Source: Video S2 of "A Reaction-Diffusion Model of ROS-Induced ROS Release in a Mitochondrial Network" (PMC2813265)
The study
The authors build a computer model of how reactive oxygen species (ROS) link neighbouring mitochondria in heart muscle cells, and do imaging experiments on isolated cardiomyocytes to test its assumptions, including how mitochondria respond to superoxide added from outside.

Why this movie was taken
It belongs to a series in which a partially permeabilised (saponin) ventricular myocyte, guinea pig according to the methods, is superfused with potassium superoxide (KO2), a superoxide donor, at 10, 20 or 30 µM. This one is a prolonged exposure to 30 µM. The cell was loaded with TMRM (mitochondrial membrane potential) and CM-H2DCFDA (its product CM-DCF reports ROS). Two-photon imaging. Two stacked panels of the same field: probably TMRM above and CM-DCF below, as stated for the companion Video S1. The display colours, including red and green in the lower panel, are not explained. The methods give a 3.5 s frame interval; there is no printed clock or scale bar, and it is not stated when KO2 was added relative to the first frame.

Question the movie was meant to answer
Do the two mitochondrial dye signals change during exposure to 30 µM KO2, and if so how, when and where in the cell?

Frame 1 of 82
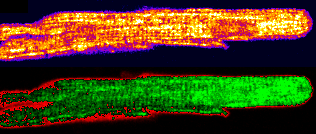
This ventricular myocyte is packed with mitochondria lying in rows between the myofibrils. Their respiratory chains pump protons outward, building the inner-membrane potential that drives ATP synthesis and draws in cationic TMRM. Electrons that leak from the chain form superoxide, which is normally dismutated to peroxide and removed by the glutathione and thioredoxin systems. In other cardiomyocyte work, excess ROS opens inner-membrane channels (IMAC or the permeability transition pore), so a mitochondrion depolarises, releases more ROS and may trigger its neighbours (PMC7519669). Saponin has opened the sarcolemma so that KO2 can reach the mitochondria directly, testing whether outside superoxide can start this.

For now the network is energised: TMRM, probably the upper panel, is strong along nearly the whole cell, in lengthwise rows with fine cross-striation. Two dimmer but not empty patches in the cell's interior, one toward each end, are probably its nuclei, with mitochondria above or below them supplying the residual signal. CM-DCF, probably below, is already uneven: it reaches the display ceiling near the rounded end and is weak at the cleft end. Because the probe accumulates irreversibly oxidised product, this gradient could reflect earlier oxidative stress, but uneven loading, retention or permeabilisation would look the same. The companion Video S1, at 10–20 µM KO2, shows what is almost certainly this same cell, with the same cleft, side spur and nucleus. If that run came first, this cell is not untreated; the order is not stated, so this frame is a reference rather than a baseline.

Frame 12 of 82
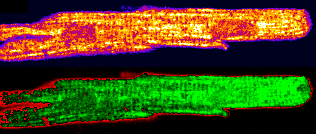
Over about 38 s, at the stated frame interval, most mitochondria hold their membrane potential while the ROS probe becomes more oxidised. TMRM stays strong in the lengthwise rows through mid-cell, with no depolarising front. CM-DCF rises by roughly 7–10% through mid-cell, mostly within the first 25 s. It hardly rises in the cleft-end lobes, and near the rounded end it already sits at the display ceiling, so the rise there cannot be judged. The probe itself reacts poorly with superoxide or peroxide and is oxidised mainly by stronger secondary oxidants, or by cytochrome c (PMC9329753). The entering superoxide is therefore probably acting through such products, while antioxidant defences keep ROS below the level that opens inner-membrane channels.

TMRM slips by 6–9% in the cleft-end lobes. At the extreme tip it falls by about 15%, and CM-DCF dims there with it.

Some of this change may be optical: part of one long edge is filling in and the cleft-side nucleus is becoming better defined, as if the cell had settled or shifted in focus.

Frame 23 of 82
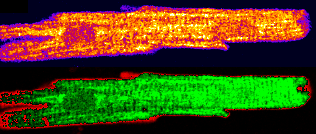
Most of the network stays energised, and the apparent loss of TMRM at the rounded tip is probably the tip leaving the focal plane rather than mitochondria failing. Over the next 38 s or so, TMRM and CM-DCF fall together in a small notch there, with TMRM dropping at least as early. The nucleus near the tip blurs while the cleft-side nucleus sharpens, as expected if the cell is slowly tilting. In the companion Video S1, almost certainly the same cell, the tip is already forked with a gap in this place at its first frame, in a plane where the cleft-side nucleus is sharp. The notch is therefore likely part of the tip's shape in this plane. The display change at the tip marks low signal, as along the cell margin, not a ROS burst. Local depolarisation with dye release remains possible but is not needed.

Elsewhere, CM-DCF rises a few per cent more through mid-cell, so oxidation continues in mitochondria that still hold most of their TMRM. In the cleft-end lobes TMRM falls by a further 10–16% while CM-DCF stays level. A small early loss of potential, tilt or bleaching could explain that; no front advances inward from either end.

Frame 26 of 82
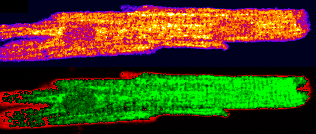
Over these 10 s or so the mitochondrial network barely changes. At the rounded tip CM-DCF falls slightly further and its weak zone reaches into both corners, while the low-TMRM pocket changes little. The mitochondria just behind it still hold TMRM. The nucleus near this end is as blurred as before, so the tip lying outside the focal plane remains the simplest explanation, and there is no sign of regenerative ROS-induced ROS release along the cell.

At the cleft end, TMRM is about 7% weaker in the lobes and CM-DCF a few per cent weaker at most. This barely exceeds frame-to-frame flicker but continues the slow TMRM decline there. The CM-DCF rise in mid-cell has not continued, and its strong zone looks a little less uniform, hinting that oxidation is now roughly balanced by dye loss or bleaching.

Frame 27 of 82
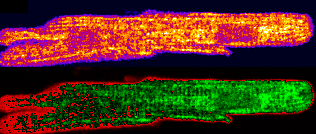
The mitochondria at the rounded tip have not lost their potential: TMRM is strong there again, right to the end, and CM-DCF has partly returned with it. Because the whole cell shifted and the nuclear patch near the tip sharpened in this same step, the optical plane was almost certainly reset. The tip had drifted out of focus, which rules against lasting local failure or pore opening.

Across the rest of the cell CM-DCF drops abruptly by about 10–20%, fairly evenly along its length. The cleft-end lobes look most affected only because they started weak and now cross into the low-signal display range. TMRM does not follow: it rises by about 10–13% in the lobes and falls by only about 5% through mid-cell, apart from the newly sharp nucleus. Pore opening across the network should have collapsed TMRM too, so this is unlikely to be mitochondrial dye release. Refocusing, a changed detector setting or an unshown gap with leak or bleaching could explain it. ROS cannot be compared across this step, but the network is still energised, with no depolarisation wave.

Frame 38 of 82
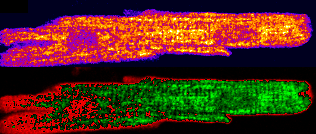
The mitochondrial network stays energised through about another 38 s of exposure: TMRM changes by only a few per cent through mid-cell and no depolarisation front appears. The cleft-end lobes behave differently. There TMRM fades by roughly 20% in the thinner lobe and 16% in the broader one, while CM-DCF falls by only about 10%. CM-DCF also weakens over the nearby nucleus, where there are few mitochondria to hold dye. Between the two nuclei CM-DCF rises slightly for the first 15 s and then returns to where it began, so net oxidation of the probe is no longer visible. In the lobes, a partial loss of potential, bleaching or drifting focus could each contribute, and lower CM-DCF is not evidence of less ROS there.

At the rounded tip, both dyes are lost again in the same small notch, TMRM at least as early as CM-DCF. The nearby nucleus blurs as the cleft-end nucleus sharpens, so the cell is again tilting slowly through the focal plane, and the notch needs no mitochondrial failure.

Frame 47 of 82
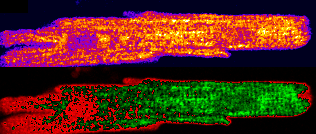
Mitochondria through mid-cell still hold their membrane potential after roughly another 30 s, while those in the thinner cleft-end lobe continue to lose it or drift out of view. TMRM there falls by a further 14%, whereas the broader lobe is steady and bright mitochondria flank the nearby nucleus. No front advances along the rows. Such a difference between two neighbouring lobes is not what uniform bleaching would give, though tilt of the thin lobe could.

CM-DCF falls by about 10% in both lobes but by only 2–4% through mid-cell, and its low-signal area over the cleft-end nucleus fills in, with some flicker. In the broader lobe, where TMRM is steady, this fits slow dye leak or bleaching better than sustained pore opening. In the thinner lobe both dyes are falling, so early mitochondrial failure cannot be excluded.

At the rounded tip, the notch deepens into a wedge in both dyes together, as expected if it is the tip's outline entering the focal plane. It has not recruited neighbouring mitochondria.

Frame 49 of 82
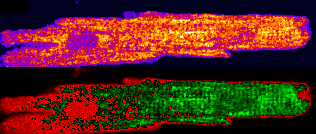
The mitochondrial network is still energised about 7 s later, with bright TMRM rows through mid-cell and no depolarisation front. The whole cell shifted sideways and returned without shortening, and its cross-striations keep their spacing, so this was probably movement of the preparation rather than a contraction.

Only the two ends change slightly. At the rounded tip, TMRM flickers lower in the pocket at the notch, which the slow tilt of the tip would explain. In the cleft-end lobes TMRM and CM-DCF are each about 4–5% weaker, close to frame-to-frame flicker but in line with the slow fade in the thinner lobe. If the change is real, it remains local and has not spread along the mitochondrial rows.

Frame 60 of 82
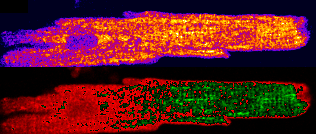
The myocyte is now losing CM-DCF faster and over its whole length, while mitochondria at the cleft end are probably beginning to depolarise. Over about 38 s CM-DCF falls by roughly a third in the thinner cleft-end lobe, a quarter in the broader one, and 13–18% from mid-cell to near the tip. The display threshold makes this graded decline look like an advancing front, but the loss is real in the signal. Faint material outside the cell does not dim, so a lower detector gain is unlikely.

TMRM falls by more than 40% in the thinner lobe and nearly 20% in the broader one, but by only about 5% through mid-cell. In the thin lobe both dyes therefore go together, which fits failing mitochondria or a lobe leaving focus. From mid-cell toward the tip CM-DCF falls while TMRM persists, so dye there is probably leaking through the permeabilised membrane or bleaching, rather than leaving by sustained pore opening. This does not show that ROS is falling.

At the rounded tip the notch widens into one corner in both dyes as the nearby nucleus blurs further, which again points to tilt. No wave crosses the cell.

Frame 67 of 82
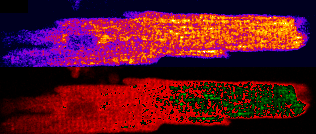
Mitochondria at the cleft end are now probably depolarising, and the loss is creeping inward. Over about 25 s, TMRM falls by half or more in both lobes, by a quarter around the nearby nucleus and by about 15% just beyond it. The nucleus also dims, as expected if mitochondria above and below it release TMRM. Cross-striations persist in the lower lobe's CM-DCF signal, so defocus alone is a weaker explanation, though thinning or tilt could contribute.

CM-DCF falls alongside TMRM in the lobes, at a similar pace. Its loss runs ahead only from mid-cell toward the tip, where it drops 12–20% while TMRM rows remain bright. The parallel loss at the cleft end suggests that inner-membrane failure or wider membrane damage there releases both dyes. Uniform bleaching would not produce this end-first pattern.

At the rounded tip, the notch deepens in one corner in both dyes while TMRM just behind it is unchanged and the nearby nucleus is almost lost to view, as continued tilt would produce. The cleft-end failure is gradual and has no CM-DCF surge, so it looks more like spreading local damage than a fast regenerative ROS wave.

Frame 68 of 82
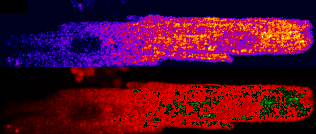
The mitochondria at the rounded tip still hold membrane potential: TMRM reaches the end again in this single step, and CM-DCF partly recovers where the notch was. The cell shifts, its outline changes, the nucleus near the tip reappears and material outside the cell brightens, so the focal plane was probably reset, as at frame 27. The tip had most likely tilted out of focus again.

The cleft end differs. TMRM drops by roughly half in both lobes and around their nucleus, and CM-DCF falls with it. The abruptness is probably optical, but comparison with the earlier refocus, where the tip-side nucleus was about as sharp, is informative. Since then TMRM has fallen by some 85–90% in the lobes, 25–40% through mid-cell and about 18% near the tip. CM-DCF has fallen as far in the lobes and by over a third near the tip. Mitochondria at the cleft end have therefore probably lost most of their potential over the exposure, even allowing for imperfectly matched planes.

The new CM-DCF gap near the tip matches the nucleus, so it is not a fresh site of dye release. Mid-cell mitochondria remain energised, but with less TMRM than before.

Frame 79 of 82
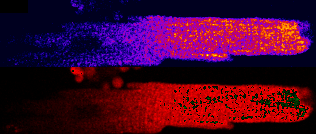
Mitochondria at the cleft end keep losing membrane potential, and the loss has crept past their nucleus into the cleft-side part of mid-cell. Over about 38 s TMRM falls to almost background in the lobes, by half around their nucleus and by about 40% just beyond it. Its boundary retreats by roughly a tenth of the cell's length, about eight sarcomeres. If a sarcomere is near 1.9 µm, that is about 0.4 µm/s, over twenty times slower than the roughly 10 µm/s depolarisation waves measured in guinea pig myocytes (PMC7077512). CM-DCF now falls across the same territory but more slowly than TMRM. Opening of inner-membrane channels in progressively failing mitochondria could explain both losses, as could membrane damage spreading from this end; dye loss alone does not tell us what ROS is doing.

Focus drift contributes again: round bodies outside the cell sharpen, the tip-side nucleus blurs, and the tip notch returns in both dyes for a third time, so it is probably tilt. But CM-DCF cross-striations remain visible at the retreating boundary, so defocus alone is a poor explanation there.

Mitochondria nearer the tip stay energised, though TMRM falls by about 15% there, and the gradual retreat lacks a regenerative wave's abruptness.

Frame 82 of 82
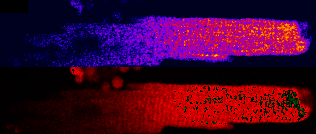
The myocyte ends the movie with its mitochondrial network divided: cleft-end mitochondria have lost nearly all their TMRM and probably most of their potential, while those toward the rounded tip remain energised. Over these last 10 s or so the TMRM boundary keeps retreating, by about three to four sarcomeres, and the cleft-end mitochondria do not recover. TMRM falls by another 12–16% through mid-cell and about 6% near the tip. CM-DCF's highest values thin slightly, leaving their densest patch just behind the tip notch. Continuing loss of potential could explain the TMRM fall, with dye leak, bleaching and drift contributing.

Across roughly 4.7 min at the stated interval, CM-DCF first rises through mid-cell and then falls along the whole cell, most at the cleft end. TMRM is lost with it in the cleft-end lobes, but later and less from mid-cell to the tip. This fits gradual permeability failure, perhaps as antioxidant defences run down, but the refocusing steps, leak and missing untreated control leave KO2 unproven as the cause. No regenerative ROS-induced wave is visible before recording stops.

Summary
Cardiac mitochondria lie in rows between myofibrils. Their respiratory chains maintain the potential that holds TMRM, while antioxidant systems limit ROS. Excess ROS can open inner-membrane channels and, in other cardiomyocyte studies, spread depolarisation between neighbours (PMC7519669).

The network began energised. CM-DCF rose by up to about 16% through mid-cell until roughly 80 s, consistent with oxidation of the probe, but hardly in the cleft-end lobes. TMRM slipped slowly in those lobes from early on, partly through focus drift. At about 91 s the field was refocused and CM-DCF dropped by 10–20% along the whole cell. TMRM then held through mid-cell but kept fading in the thinner lobe, and from about 170 s both dyes fell steeply at the cleft end. CM-DCF also declined toward the tip, where TMRM largely held. Between the two refocusing steps (about 91 and 235 s), which show roughly the same plane, TMRM fell by 85–90% in the lobes, 25–40% through mid-cell and 18% near the tip. The boundary then crept inward at about one sarcomere every 4–5 s until the end at 284 s. This fits gradual permeability failure better than a regenerative wave. The recurring notch at the rounded tip is probably its shape in a drifting focal plane.

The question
Partly. Both signals change. CM-DCF rises first (frames 1–23, mid-cell), drops stepwise at frame 27, then falls everywhere, most at the cleft end (frames 47, 60, 67). By frame 82 it is below its starting level throughout. TMRM declines first in the thinner cleft-end lobe (already visible by frames 38–47), then in both lobes and inward (frames 60–82), with milder dimming toward the tip. No fast wave or late CM-DCF surge appears. In the laser-flash companion Video S4, most of the signal collapse takes about 2 s.

The movie cannot show that KO2 caused this: its addition time is unknown and there is no untreated control. Video S1 shows almost certainly the same cell at 10–20 µM, so it may already have been exposed. Tilt, refocusing, leak and bleaching affect both signals, and falling CM-DCF does not mean falling ROS.

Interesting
1. The two dyes part company only away from the failing end. In the thinner lobe TMRM falls at least as early as CM-DCF. From mid-cell to the tip CM-DCF declines while TMRM persists, so leak or bleaching may dominate there and inner-membrane failure at the cleft end. I am fairly confident of the regional difference, but not of the cause. Test with z-stacks, a ROS-insensitive retained dye, and cyclosporin A or an IMAC blocker.

2. Failure progresses from the cleft end, where CM-DCF was weakest at the start. In Video S1 the same lobes also lose most of their TMRM while CM-DCF climbs through the rest of the cell. Those mitochondria may be more exposed by saponin or isolation damage, or have weaker antioxidant reserves. The repeat makes the polarity fairly certain. Test by imaging glutathione and a permeabilisation marker, reversing the superfusion direction, and running vehicle controls.

3. The cell does not hypercontract, although many mitochondria probably depolarise: mid-cell striation spacing stays constant to within about 3%. Bath ATP or calcium buffering, if present, may keep myofibrils relaxed, separating mitochondrial failure from rigor. I am confident there is no shortening in mid-cell; the explanation is a guess. Test by measuring sarcomere length while varying ATP and calcium.

